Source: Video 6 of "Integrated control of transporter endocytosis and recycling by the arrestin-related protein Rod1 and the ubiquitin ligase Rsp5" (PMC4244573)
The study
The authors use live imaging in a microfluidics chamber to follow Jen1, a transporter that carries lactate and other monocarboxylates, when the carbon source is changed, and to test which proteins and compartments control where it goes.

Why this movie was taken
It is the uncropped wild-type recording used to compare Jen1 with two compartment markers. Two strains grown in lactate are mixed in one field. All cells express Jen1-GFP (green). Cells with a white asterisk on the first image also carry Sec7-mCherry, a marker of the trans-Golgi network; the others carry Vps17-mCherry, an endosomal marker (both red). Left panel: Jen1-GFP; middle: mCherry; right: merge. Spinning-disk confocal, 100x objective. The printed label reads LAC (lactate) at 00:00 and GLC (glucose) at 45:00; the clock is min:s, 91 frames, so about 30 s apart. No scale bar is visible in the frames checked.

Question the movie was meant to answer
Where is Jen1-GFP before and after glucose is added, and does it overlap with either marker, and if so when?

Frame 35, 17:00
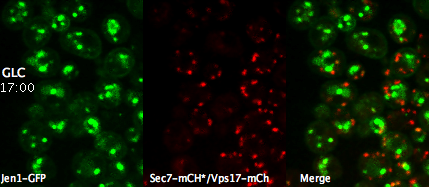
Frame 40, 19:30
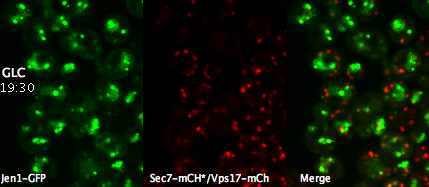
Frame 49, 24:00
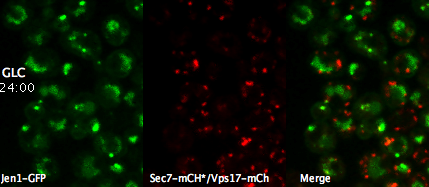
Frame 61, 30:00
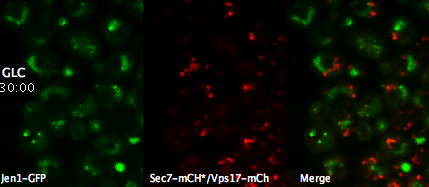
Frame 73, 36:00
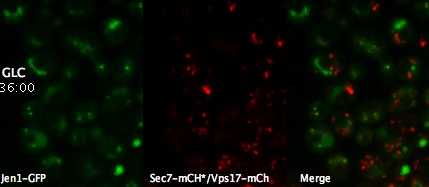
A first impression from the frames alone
A long-lived Jen1 body with little Vps17 appears to empty into a vacuole-like area in one late step. Seen: from about 22:00 this cell holds a smooth GFP area in a hollow that excludes diffuse Vps17, plus one large bright Jen1 body that carries little Vps17, unlike most bright bodies here. The body persists for more than 10 min and collapses within about a minute after 33:30. By the earlier measurement, the smooth area brightens by about 40% while the rest of the field dims. Inference: this body may be an endosome that has shed retromer but waits before fusing with the vacuole. Delivery would then be a discrete, delayed step rather than a steady drip. The body leaving the plane as the vacuole moves into it could look similar.

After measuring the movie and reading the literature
A yeast endosome may empty into the vacuole
In one yeast cell, a bright packet of a nutrient transporter collapsed within 30 seconds while the neighbouring vacuole-like space brightened, which fits delivery in a burst, as already described for another transporter, but a single image plane cannot rule out that the packet simply moved out of view.

The test that would settle this, a z-stack with a vacuole dye, cannot be run on this one-plane movie. What follows separates what is seen from what is inferred.

Seen, in one cell: after glucose, a bright Jen1 body stays for about 13 min opposite a smooth area that excludes Vps17 and is probably the vacuole. Its peak drops from 165 to 48 between 34:00 and 34:30 and never recovers, while the smooth area rises from about 42 to 54 at once and 67 within 3 min. The area does not grow, the field does not jump, and the cell's GFP in the plane changes by only 1% across the step.

Counts temper this. Eight lasting one-frame collapses were found in the movie; four had a smooth area close enough to test, and it brightened in 2 of 4, once strongly here and once weakly in a Sec7 cell. With a looser detector, 24 of 44 sudden drops return, so movement through the plane is common, and a body in this very corner dimmed and returned at 18:00-20:30. Both lumen rises fade again within minutes. Here the rise begins a frame early, as a smaller body fades.

I put a burst of delivery at about 0.5 and movement in z at about 0.38. For delivery speak the near balance of loss and gain, the unchanged outline and the lack of return.

The retromer claim is only partly right. Vps17 near the large body was lower than at small bodies for most of its life, but a Vps17 spot lay 2-4 pixels away in the last 3 min, and one remained with a faint Jen1 remnant afterwards. The excess over other cytoplasm is small, and the channels were taken in sequence. This gives no support to shedding of retromer just before fusion, and does not prove the opposite.

Delivery is not shown to be generally discrete: another cell's lumen brightened gradually over 5 min. Videos 2 and 7 gave no paired event, but are weak tests.

The source paper reports late endosomes and vacuolar arrival, not this event. Casler and Glick, in 4D, saw the permease Mup1 pass from long-lived endosomes to the vacuole gradually or in bursts, rarely nearly all at once. What is left is a possible Jen1 example of that known behaviour, of modest interest.

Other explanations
1. Body leaves the plane while the vacuole is better centred, about 0.38. For: 24 of 44 drops return; dim-and-return in this corner at frames 37-42; reversible lumen brightness; weak remnant at the site. Against: area and red outline unchanged, this body never regains its brightness in 21 frames, loss and gain nearly balance. Red hollow size was too noisy to decide. Not excluded.
2. Delivery mainly from small bodies, about 0.08. For: a body at (36,134) fades at frames 67-69 as the lumen starts to rise. Against: its loss, about 1,000 units, is below the lumen gain of 2,074.
3. Fluorescence or display change only, about 0.04. Against: other bodies do not drop at that frame by the strict detector. It could explain the later lumen fall.
4. Retromer-stripped endosome that waits and then fuses fully (first reader): low, within the 0.5. Vps17 was lower for most of its life, but not lost just before the collapse.

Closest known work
PMC7338053 (Casler and Glick, eLife 2020; sections opened). Same: budding yeast, an endocytosed permease (Mup1) held in long-lived prevacuolar endosomes and passed to the vacuole gradually or in bursts; rarely virtually all in one burst (105-110 s, Figure 8C), with the marker Vps8 never fully lost. Different: Mup1, Vps8 and Vph1 markers, 4D volumes at 5-s steps in the example; here Jen1, Vps17, one plane, 30-s steps. Left as new: a possible example with Jen1 after glucose, and an uncertain Vps17 pattern.
PMC10978497 (2024; passages opened): Ypt7-positive late-endosome puncta mostly lose Vps35 overlap when Gyp7 is overexpressed; no timed delivery in the passages read.

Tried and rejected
Field-wide jump at frame 70: drift, field mean and sharpness smooth. Saturation: raw peak 203 at frames 68-69. Larger lumen section: no. Red hollow as a focus gauge: too noisy. Strict collapse detector: 8 events in Video 6, 1 each in Videos 2 and 7. Lumen-rise detector: this cell tops Video 6; another Video 6 cell (89,107) rose gradually, 39 to 66 over frames 38-48, with nearby bodies flickering but no single lasting collapse seen. One Video 7 hit was a moving cell; hits at its panel edge were not resolved. Relaxed drop detector: 24 of 44 return, which counts against reading any single drop as fusion.

